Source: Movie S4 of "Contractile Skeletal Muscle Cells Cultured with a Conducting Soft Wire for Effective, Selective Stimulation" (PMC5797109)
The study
The authors grow mouse C2C12 skeletal muscle cells (myotubes) in a collagen/Matrigel gel around a soft, twisted wire of conducting polymer (PEDOT) and polyurethane, about 190 µm thick. The wire serves as an internal stimulating electrode. They test how such bundles, about 500 µm across, respond to current pulses.

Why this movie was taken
Two bundles, each with its own internal wire, were fixed side by side about 300 µm apart in the same medium, sharing one external carbon electrode at one side of the dish. It is a phase-contrast, real-time view without fluorescent markers. The two broad dark vertical structures are the bundles; the paper calls the left one 1 and the right one 2. Constant current pulses (0.23 mA, 10 ms, 1 Hz) could be sent to either wire or both, with pauses; no pulse marker is visible in the two frames seen. The bundles had been pre-exercised overnight. No scale bar or clock is visible in those frames.

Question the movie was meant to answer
Does either bundle move during the recording, and if so which one, when and how?

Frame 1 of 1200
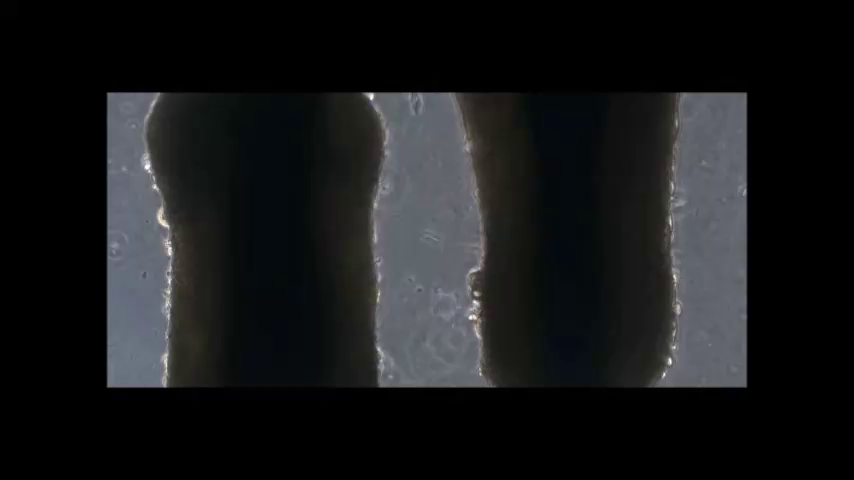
Two engineered muscles lie side by side, each made of C2C12 myotubes (fused, multinucleate muscle cells) in a collagen/Matrigel gel around a conducting wire. The wire is probably the darkest band along each bundle's core. In skeletal muscle generally, a sufficient current pulse depolarises the myotube membrane, voltage sensors trigger calcium release from the sarcoplasmic reticulum, and myosin pulls on actin. Calcium is then pumped back, so at 1 Hz each pulse should give a separate twitch. Overnight exercise probably helped the myotubes assemble and align sarcomeres, as it does in other C2C12 cultures.

The experiment asks whether one bundle can be driven alone. Current leaving a wire should be densest in the tissue wrapped around it and weaker in the neighbour, yet both share the medium and one external electrode, so spillover is possible.

A single frame cannot distinguish rest from contraction. Both bundles are intact and separated by open medium, with no visible tissue bridge to pass force between them. They are too thick to show individual myotubes or striations, so shortening must be read from their margins. The bright, rounded bodies there, probably surface cells, and the knob on bundle 2's inner edge should move with the underlying tissue.

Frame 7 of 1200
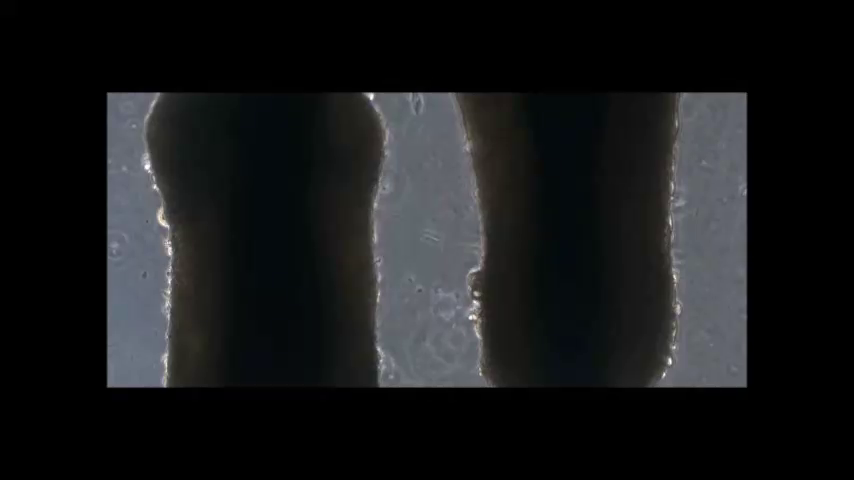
Neither muscle shortens visibly over these six frame steps. The cells along both margins of bundle 1, the knob on bundle 2's inner edge and the rounded cells on its outer edge all keep their positions relative to the debris in the medium, so no resolvable twitch reaches either surface.

The stillness also gives no sign of spontaneous beating, which some cultured C2C12 myotubes show, but the window is too brief to exclude it. If the movie runs at an ordinary video rate, these frames cover only a fraction of a second, less than one 1 Hz cycle. The myotubes could therefore be unstimulated, between pulses, or receiving current too weak to move the margin. With no pulse marker, these cannot be separated, and the stillness does not show that either bundle is unable to contract. It does give a resting baseline for judging later movement.

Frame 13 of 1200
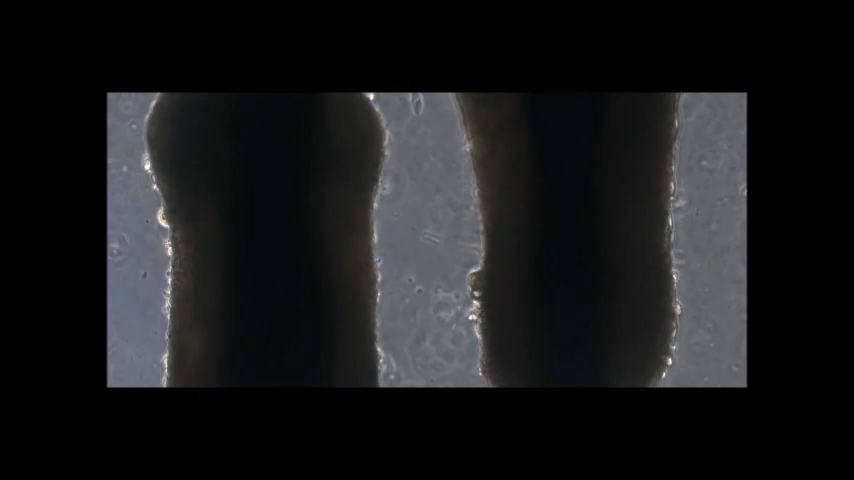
Both muscles stay at rest, with no resolvable shortening of either one. The surface cells along bundle 2's outer edge, the knob on its inner edge and bundle 1's margins all hold their positions relative to the debris in the medium, and the slight differences are no larger than frame-to-frame flicker.

This extends the quiet baseline, but only to about 12 frame steps, probably still less than one 1 Hz cycle at an ordinary video rate. A mammalian skeletal twitch typically rises and relaxes over roughly a hundred to a few hundred milliseconds, so one strong enough to move the surface should have spanned several frames. Most likely no effective pulse has yet reached the myotubes, though a weak contraction deep around the wire could be absorbed by the compliant gel before it reached the margin. With both bundles still, nothing yet bears on whether one can be driven without the other.

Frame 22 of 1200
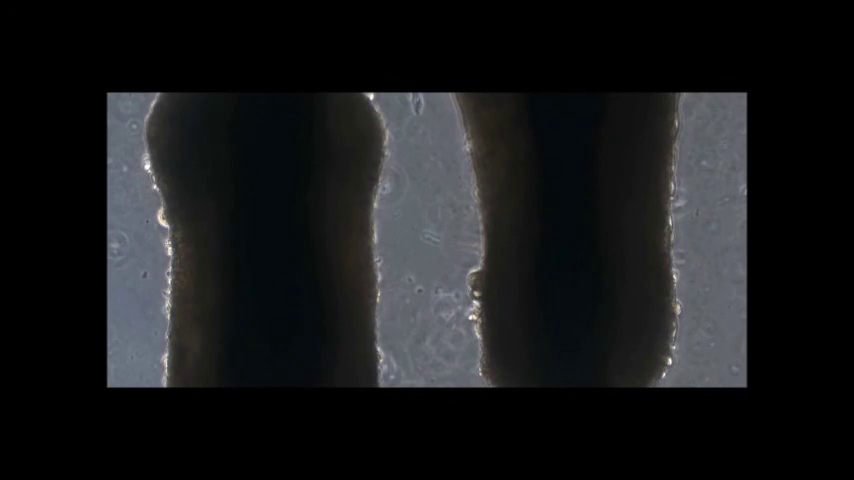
Both muscles remain at rest. The cells on bundle 1's inner margin and the knob and surface cells of bundle 2 keep their positions through this interval, with no shortening followed by relaxation. The faint tonal shifts inside bundle 1 leave its margin in place, so they are compression rather than contraction.

The quiet baseline now spans about 21 frame steps, approaching one full 1 Hz cycle if playback is at an ordinary video rate. This makes a pause before stimulation somewhat more likely than a gap between twitches, but a pulse could still be due within the next few frames. The margins also show no slow drift, so any resting tension in the myotubes is probably balanced by the gel and fixation. Selective control of either bundle remains untested.

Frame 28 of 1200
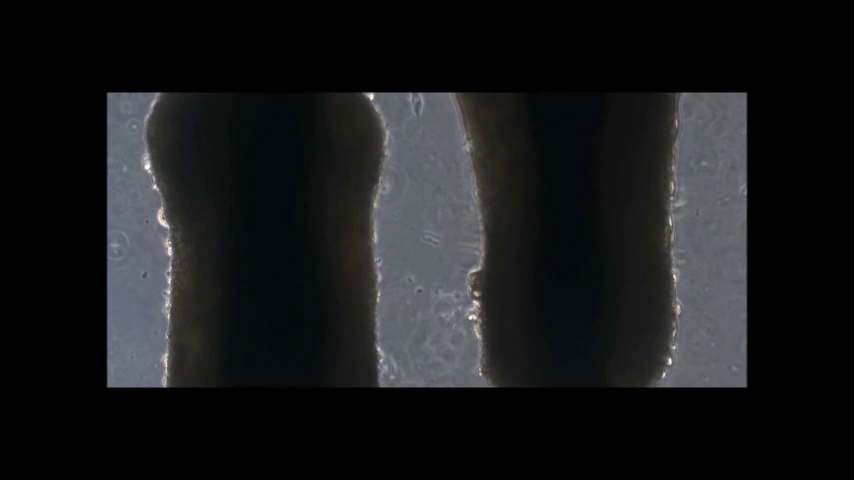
Both muscles are still at rest. The rounded cells on bundle 1's outer margin and the knob and surface cells of bundle 2 keep their places relative to the debris in the medium, so neither bundle shows shortening or the slower relaxation that would follow it.

The quiet baseline now covers about 27 frame steps, roughly one full 1 Hz cycle at an ordinary video rate of 25 to 30 frames per second. If effective pulses were running, about one twitch should have fallen within it, so the myotubes are more likely unstimulated than caught between twitches. A very brief or weak twitch that left the margins unmoved is not ruled out, and the true frame rate is unknown. Neither bundle shows spontaneous beating so far, which would make a later rhythmic movement easier to attribute to the pulses.

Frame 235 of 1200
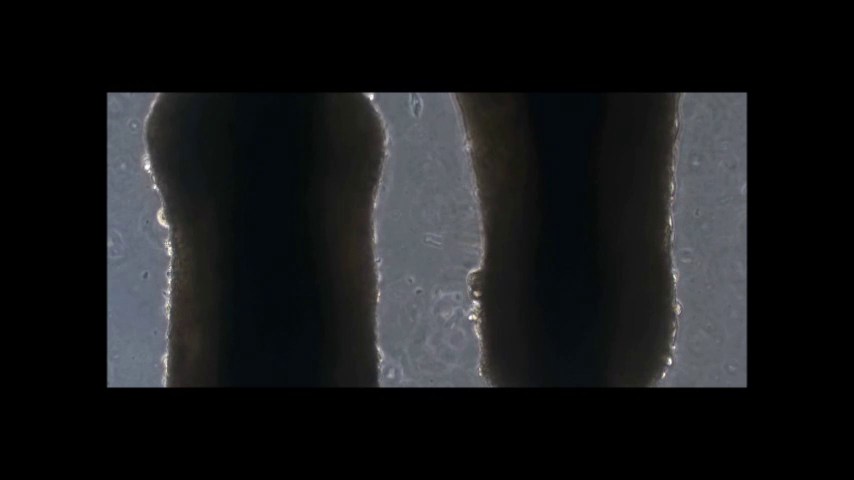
Bundle 1 has started to twitch rhythmically while bundle 2 stays at rest. Its myotubes contract from about frames 51, 77, 103, 133, 161, 187 and 215, seven brief twitches with full recoil between them; the last falls inside the latest stretch, and by frame 235 the muscle is relaxed again. The spacing averages about 27 frames, which fits 1 Hz pulses if playback is an ordinary video rate. With such regular single twitches after a silent start, pulses through wire 1 are more likely than spontaneous beating, though no pulse marker confirms them.

The movement is small but looks like muscle shortening. The cells at the upper end of bundle 1 move down along it by very roughly 5 µm, its lower inner margin moves up by 2 to 3 µm, and its outer margin bulges outward by about 4 µm while the middle of the inner margin hardly moves (assuming a 500 µm bundle). Muscle works at nearly constant volume, so shortening must widen it (PMC5999145).

Each twitch is over within about 10 frames, as expected if each pulse releases calcium and the sarcoplasmic reticulum takes it back before the next. Bundle 2's margins hold within a fraction of a micrometre throughout, so neither current nor force from bundle 1 visibly reaches it. Bundle 2's own ability to contract is still untested.

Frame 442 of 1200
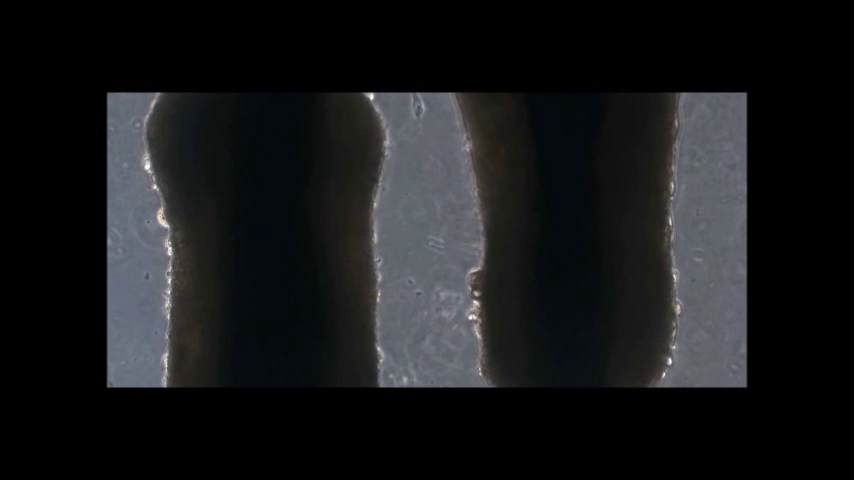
The activity passes from bundle 1 to bundle 2. Bundle 1 twitches three more times, from about frames 239, 267 and 295, completing a train of ten, then goes quiet. Both muscles rest for about 130 frames, roughly five 1 Hz cycles. Bundle 2 then makes its first contraction near frame 427: its inner and outer margins swing toward bundle 1 by very roughly 3 to 6 µm, assuming a 500 µm bundle, and the lower margin moves up along the bundle. By frame 442 its myotubes have relaxed and the resting form has returned.

An abrupt stop after ten even twitches, with no slowing or fading, fits pulses being switched off better than fatigue. Bundle 1 stays still while bundle 2 pulls, the mirror image of the earlier train. Because bundle 1 has just shown that it can contract, its silence now is informative: whatever drove bundle 2 left bundle 1's myotubes below threshold. Since neither margin follows the other, the medium between the bundles also passes on no visible force. Bundle 2 has so far twitched only once, so its pacing still needs a repeat.

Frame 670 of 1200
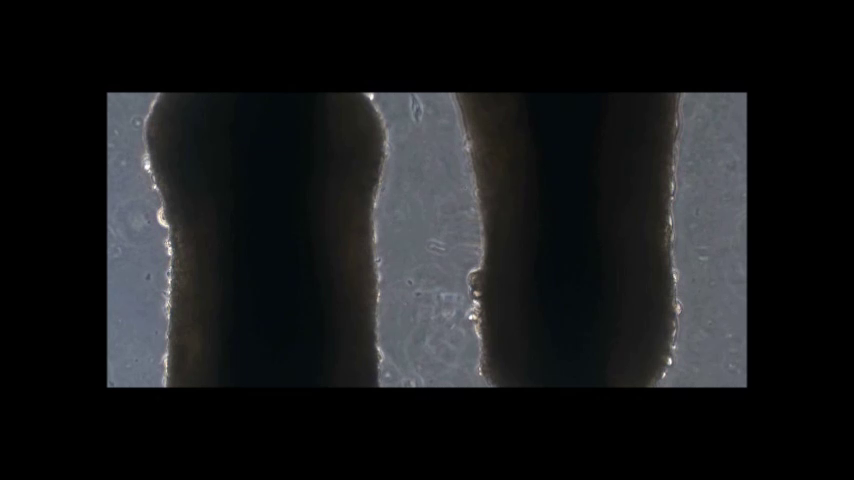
Bundle 2 is now being driven rhythmically while bundle 1 rests. Its myotubes twitch eight more times, from about frames 455, 485, 511, 539, 563, 589, 619 and 647, and recoil fully each time; by frame 670 it is relaxed again. The spacing averages about 27 frames, the same rhythm bundle 1 showed earlier, so the same 1 Hz pulse source, now sent to wire 2, is the likely cause.

In each twitch the inner margin moves toward bundle 1 by very roughly 5 to 7 µm (assuming a 500 µm bundle), the lower part moves up along the bundle and the upper inner margin slightly down. The two ends therefore approach each other while the whole muscle swings sideways. The inner margin moves further than the outer over the upper and middle bundle, which widens by about 2 µm there, as expected of a shortening muscle of nearly constant volume.

Bundle 1's margins stay within a small fraction of a micrometre during all eight twitches. It contracted strongly earlier in the movie, so this silence is good evidence that current from wire 2 does not bring its myotubes to threshold.

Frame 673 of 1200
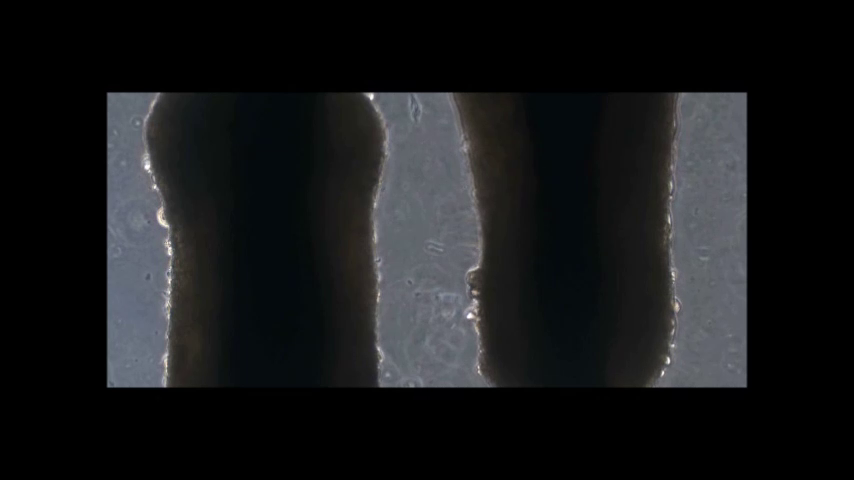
Bundle 2 twitches again, the tenth contraction of its train and on time, about one cycle after the one near frame 647. Its inner margin and surface cells have shifted toward bundle 1 by frame 671 and are held there at frame 673, very roughly 5 to 6 µm if the bundle is about 500 µm wide. The outer margin moves the same way but only about half as far, so the muscle swings sideways and also widens slightly. The knob and lower margin move up along the bundle, as axial shortening would produce.

Such a fast onset, within about two frames, fits synchronous calcium release and cross-bridge pulling in many myotubes. Uneven pull around the flexible wire, or mounts that yield unequally, could cause the swing. Bundle 1 stays still, which rules out a whole-dish jolt and fits current confined to bundle 2. Nearby particles shift slightly with the margin, probably carried by the medium. Relaxation is not yet visible.

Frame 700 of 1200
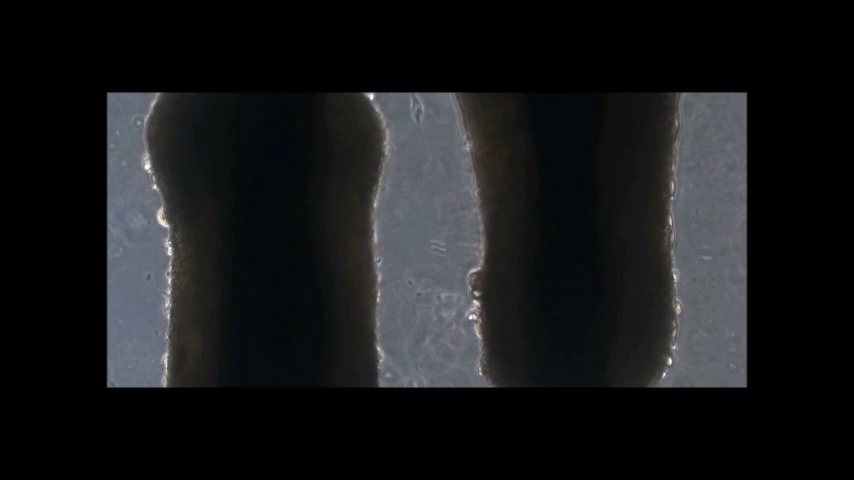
Bundle 2 relaxes, completing its tenth twitch. Its inner margin, knob and outer surface cells are about half recoiled at frame 677, essentially back by frame 683, and then hold to frame 700. The return of very roughly 5 to 6 µm, if the bundle is about 500 µm wide, matches the pull, so no resolvable shortening remains. Rise plus relaxation takes about 10 to 12 frames, a few tenths of a second at an ordinary video rate. That suits calcium being pumped back into the sarcoplasmic reticulum and cross-bridges detaching, while stretched gel and the flexible wire probably supply the recoil.

The next twitch would have been due near frame 698 but has not appeared, so bundle 2's train has probably ended after ten, the number bundle 1 gave. Bundle 1 stays still throughout.

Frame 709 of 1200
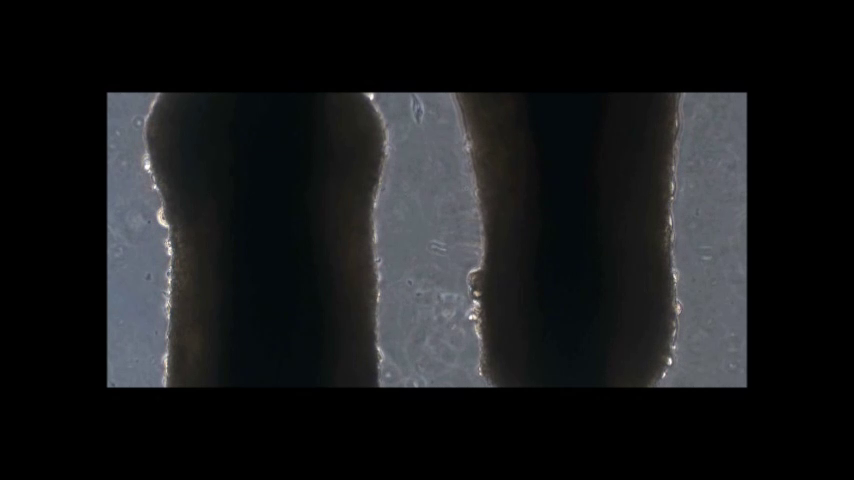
Bundle 2 stays relaxed and bundle 1 stays at rest. Bundle 2's knob, inner margin and outer surface cells hold their recoiled positions from frame 700 to 709, and the rounded cells on bundle 1's outer margin keep their place.

The timing matters. Bundle 2 had been twitching about every 27 frames, so an eleventh contraction should have begun near frame 698, and each earlier one stayed visible for several frames. Its absence means the myotubes received no effective pulse, rather than that we are simply between twitches. Its tenth twitch was as strong as its first, so a sudden failure of the muscle is less likely than the pulses to wire 2 being paused. That no beating continues also argues against a spontaneous rhythm.

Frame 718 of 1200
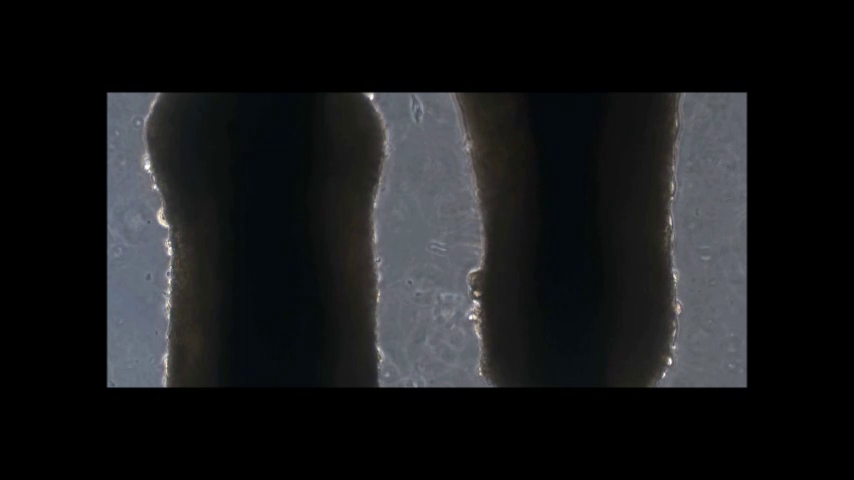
Neither muscle contracts in this interval. Bundle 2's knob, inner margin and outer surface cells keep their relaxed positions, and bundle 1's margins stay in place. The myotubes of bundle 2 have stayed mechanically relaxed since about frame 683, with no delayed pull and no slow creep that would suggest lingering tension.

About 47 frames now separate this frame from the onset of the last twitch, well over one 27-frame cycle, so the pause in bundle 2's activity is real. Both muscles being quiet together is what a gap between stimulation periods would look like; bundle 1's stillness here says nothing further about selectivity.

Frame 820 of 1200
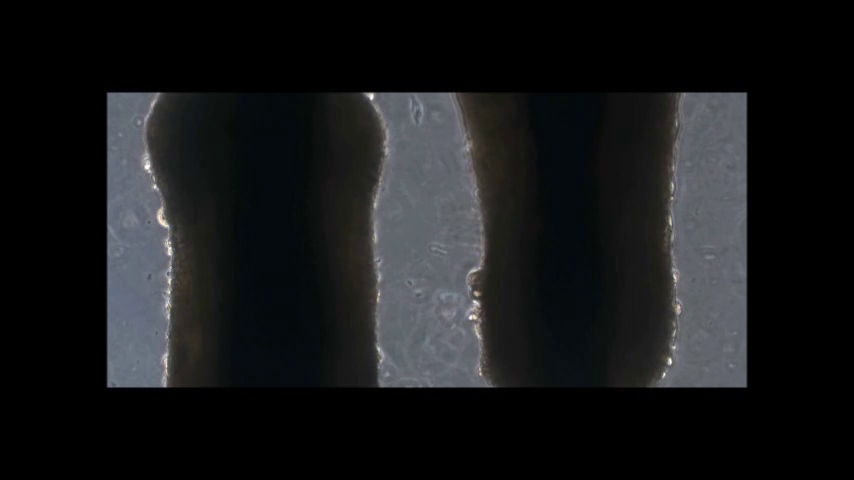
Both muscles stay mechanically quiet through the whole interval, and bundle 2 keeps the relaxed state it reached after its train of ten twitches. Bundle 2's knob, inner margin and outer surface cells match their frame 718 positions at frame 820, and bundle 1's margins also hold within a fraction of a micrometre.

At 27 frames per cycle, about four pulses' worth of time passes here, and more than five since bundle 2 last pulled, without a single twitch in either muscle. The pause resembles the earlier one between bundle 1's train and bundle 2's. It also shows that neither set of myotubes beats visibly on its own after stimulation stops, which makes the earlier regular twitches much easier to attribute to pulses. The absence of residual displacement means ten twitches left bundle 2 with no resolvable contracture or slip on its wire.

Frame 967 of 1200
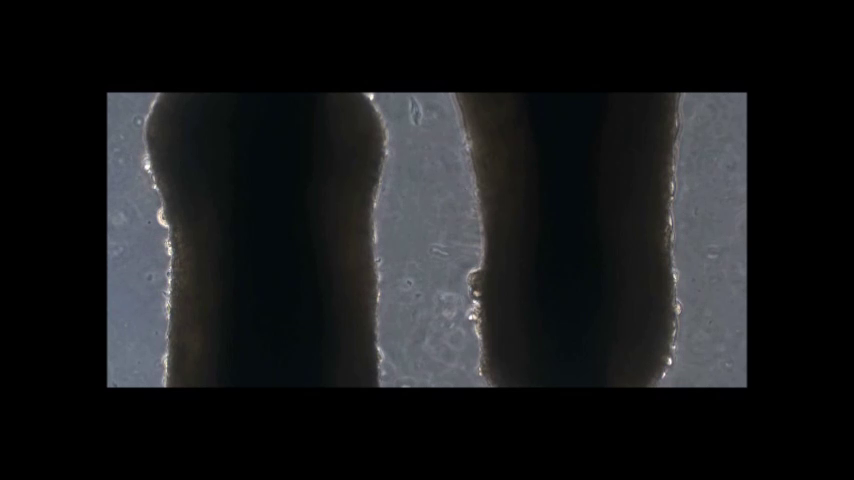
Both muscles now contract, first bundle 1 alone and then both together. After the long pause bundle 1 twitches from about frame 915, with the same outward bulge and shortening as in its first train, while bundle 2 does not move. About one cycle later, from frame 939, both pull at once, peak near frame 943 and are nearly back by frame 951; at frame 967 both are at rest. The two muscles move in their own directions: bundle 1's outer margin bulges outward by about 4 µm, and bundle 2 swings toward bundle 1 by roughly 8 to 11 µm, assuming 500 µm bundles.

The lone first twitch suggests that pulses to wire 1 were switched on one cycle before those to wire 2. That pulse again left bundle 2 still, so current from wire 1 alone does not reach its threshold. In the shared twitch bundle 2 rises and relaxes slightly later than bundle 1, by perhaps a frame or two.

Bundle 2's swing is about one and a half times that of its solo train, whereas bundle 1's is unchanged. Current from both wires may together recruit more of bundle 2's myotubes, or its own current may be higher; the movie cannot separate these. Another joint pull is due about now.

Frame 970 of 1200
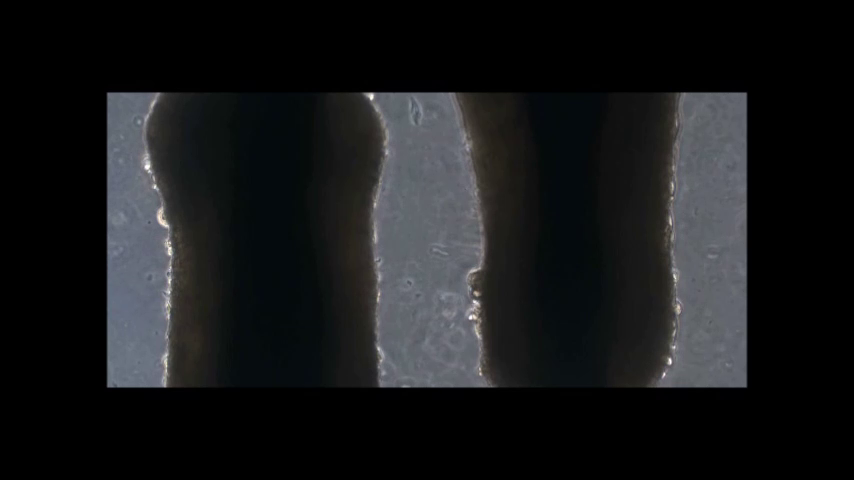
Neither muscle contracts over these three frames. Bundle 2's knob, inner margin and outer surface cells hold their resting positions, and so do bundle 1's margins, so both sets of myotubes have fully relaxed after their shared twitch.

That twitch began near frame 939. At about 27 frames per cycle, with a frame or two of uncertainty, the next would start around frames 966 to 970, so this stillness does not yet count against a continuing pulse train. The next few frames are the test of whether the two muscles keep being paced together.

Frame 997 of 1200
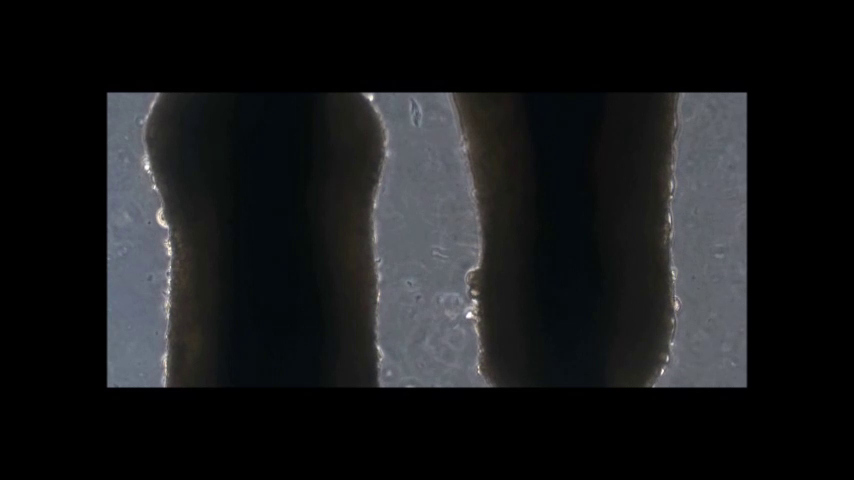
The two muscles keep twitching together. Both contract from about frame 971 and are relaxed again by about frame 981, then contract a second time from about frame 995. At frame 997 bundle 1 has already recoiled to about a third of its bulge, while bundle 2 is still near its peak, so bundle 2's contraction rises and falls slightly later. In bundle 2 the inner margin, knob and outer surface cells shift toward bundle 1 and up along the bundle, by roughly 6 to 9 µm at the middle of the inner margin, assuming a 500 µm bundle; bundle 1's outer margin bulges the other way by about 4 µm.

These onsets follow the one at frame 939 at about 27-frame intervals, so the joint rhythm matches each bundle's solo train and fits 1 Hz pacing of both wires. The later fall of bundle 2 could reflect slower calcium reuptake, a softer mechanical return, or a pulse arriving slightly later; margin movement alone cannot tell these apart.

The opposite movement of the two outer surfaces shows two muscles shortening on their own wires rather than one dragging the other.

